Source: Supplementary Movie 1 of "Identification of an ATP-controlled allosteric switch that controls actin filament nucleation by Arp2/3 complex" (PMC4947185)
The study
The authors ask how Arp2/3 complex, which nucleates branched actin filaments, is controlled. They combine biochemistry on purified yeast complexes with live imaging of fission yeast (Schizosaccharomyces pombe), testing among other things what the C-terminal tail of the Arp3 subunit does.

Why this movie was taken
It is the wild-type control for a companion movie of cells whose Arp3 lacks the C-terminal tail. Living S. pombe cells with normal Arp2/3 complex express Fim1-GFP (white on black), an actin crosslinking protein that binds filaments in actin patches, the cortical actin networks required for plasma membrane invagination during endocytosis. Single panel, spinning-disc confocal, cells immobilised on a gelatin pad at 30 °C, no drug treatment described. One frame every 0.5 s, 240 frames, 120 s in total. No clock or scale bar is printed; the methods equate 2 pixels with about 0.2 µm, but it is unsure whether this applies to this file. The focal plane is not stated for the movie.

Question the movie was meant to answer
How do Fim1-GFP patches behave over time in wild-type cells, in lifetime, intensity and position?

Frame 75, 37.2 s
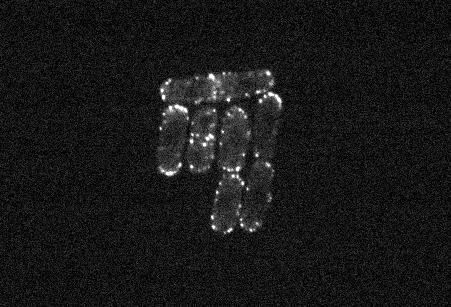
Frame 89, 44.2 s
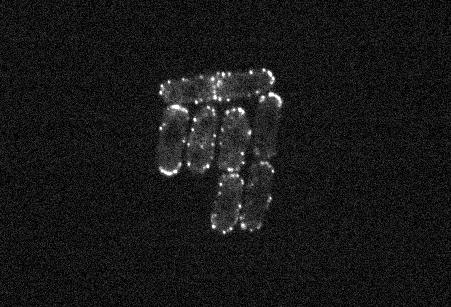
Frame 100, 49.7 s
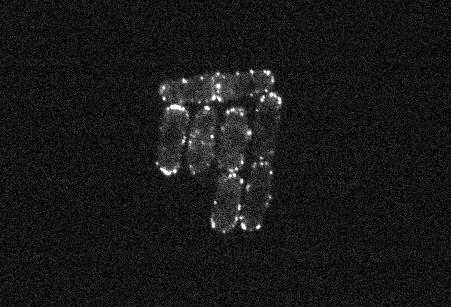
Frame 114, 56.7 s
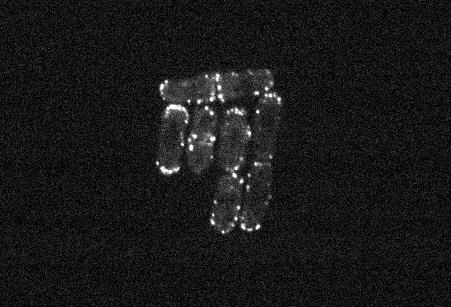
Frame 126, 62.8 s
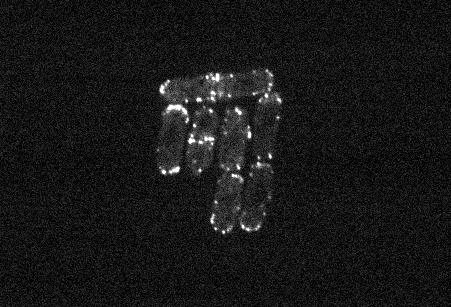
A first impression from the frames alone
Endocytic actin at a septum is assembled in repeated bursts. Seen: medial patches become dense near 36 s, mostly clear at 43 to 47 s, and return near 62 to 69 s and 78 s. They scatter at 92 s, return at 99 to 113 s and form a line again at 120 s. The long dividing cell keeps its plane occupied throughout. Earlier measurement in the summary: the medial signal fell to about a fifth of its peak. Inference: gaps between bursts are longer than one patch cycle, which could reflect a shared refractory period, pulsed cargo delivery by exocytosis, or fluctuating activator or Cdc42 supply. A small number of independent sites aligning by chance is the main alternative.

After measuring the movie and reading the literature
Septum actin gaps: chance not ruled out
In one of two dividing yeast cells the actin spots at the new cross-wall fade and return, but whether this is more than chance depends on the null model used, and new spots there neither start in clusters nor keep time across the wall.

Endocytic actin patches gather at the division plane of fission yeast. The first reader saw those of one short dividing cell appear in repeated bursts with near-empty gaps, and suggested a shared clock or supply.

First the limits: this is one septum of two, Movie 2 shows none clearly, there are no z-stacks or activator markers, and one of my tests favours the reader.

The fluctuation is real. Patch signal peaks near 36, 65 and after 100 s and falls to 7% of maximum, staying low for 12.6 s from 40.7 s. The movie has no repeated frames and little drift, and the cytoplasm does not dim in the gap. But patches never vanish (1-8 spots), only one gap is deep, and the two membranes of the plane do not peak together: upper at 36 s, both near 65 s, lower near 108 s (r=0.22, P=0.19). The long cell looks steady because its two faces, each dipping to 13-20% of maximum, are out of phase.

Is it more than chance? Shifting the cell's own tracks in time at their own positions gives the same swings (P=0.60), as does a Poisson simulation (P 0.48-0.77). New patches are not clustered in time, distant parts of the septum are uncorrelated (r=-0.004), and the gap lasts about one patch lifetime. Against this, if two patches may not share a site, the dips become unusual (P=0.07 for CV, 0.01 for depth), and the short septum is the most variable, relative to its null, of 12 regions in this movie. Two earlier nulls were also borderline or low (P 0.002-0.07), one of them anti-conservative. I therefore keep chance as most likely, at 60%, not more.

The same test shows the opposite elsewhere: the long septum and 7 of 10 tips here, and 10 of 28 in Movie 2, are steadier than chance. The short septum is anticorrelated with the rest of its cell (-0.45), but equally with part of a neighbour, so exchange of a pool remains a lead.

The paper does not discuss this. Patch rates at the full septum are published (PMC4833314).

A caution: the Fig. 3a panel labelled arp3ΔC matches frame 1 of this "wild-type" movie by eye, and patches last longer here than in Movie 2 (17.0 against 11.1 s), the direction Fig. 3d gives for the mutant. The movies were possibly swapped, so no wild-type claim should rest on this file.

Z-stacks of many septated cells would decide.

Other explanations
1. Shared refractory period, pulsed exocytosis or Cdc42/activator supply, about 20%. For: both faces low at 41-52 s, and the exclusion null. Against: no birth clustering, no distant synchrony, face correlation not significant. No marker of activator, Cdc42 or exocytosis is present, so mechanism is untested.
2. Exchange between septum and the rest of the cell (limited pool, or patches leaving the band), about 15%. For: septal and other patch signal r=-0.45 and counts r=-0.43 in this cell; total-cell CV 0.19. Long cell counts r=-0.22, P=0.054. Against: both faces anticorrelate with the upper daughter's remote region (-0.59, -0.51) but not the lower one's (-0.09, -0.03), and the lower face anticorrelates as strongly with a neighbouring cell (-0.63). Opposite ends of the same cell: mean 0.10 in 5 cells, -0.09 in 16 cells, z=0.2 and -1.9.
3. Focus or z-movement, about 5%. Cytoplasm and peak brightness steady, other cells do not follow; z-stacks, the decisive test, do not exist here.

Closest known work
Nearest: PMC4833314 (passages opened): Fim1 patches at the division site in 2-min mid-plane movies, emerging sites mapped and patches per minute by stage; most active once a full septum has formed. Same marker, place and duration. Left as new: only the time course within one septum and its test against chance, in one cell.
PMC7464287 (passages opened): model of anticorrelated Cdc42 tip oscillations with periods of several minutes; tips rather than septum, no patches.
PMC7707826 (passages opened): Fim1 patch initiation rates depend on Dip1 and Wsp1; no timing correlation between sites in the passages read.
PMC6977972 (abstract only): patch lifetimes of about 20 s.

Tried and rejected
Opposite-end anticorrelation as evidence of a shared pool: not found clearly. Automatic cell segmentation failed, replaced by hand-drawn axes. The 8-segment shift test is anti-conservative. The isolated-patch null is biased to dim patches: mean integral 9.3 against 23.3 for septal tracks; the replacement ignored saturation and band edges, so the in-place shift was added. Exclusion by track mean position is crude, with 120 shuffles per region. A disc survey found variance/mean at or above 1.5 in about 3% of discs in each movie, some away from the septum.

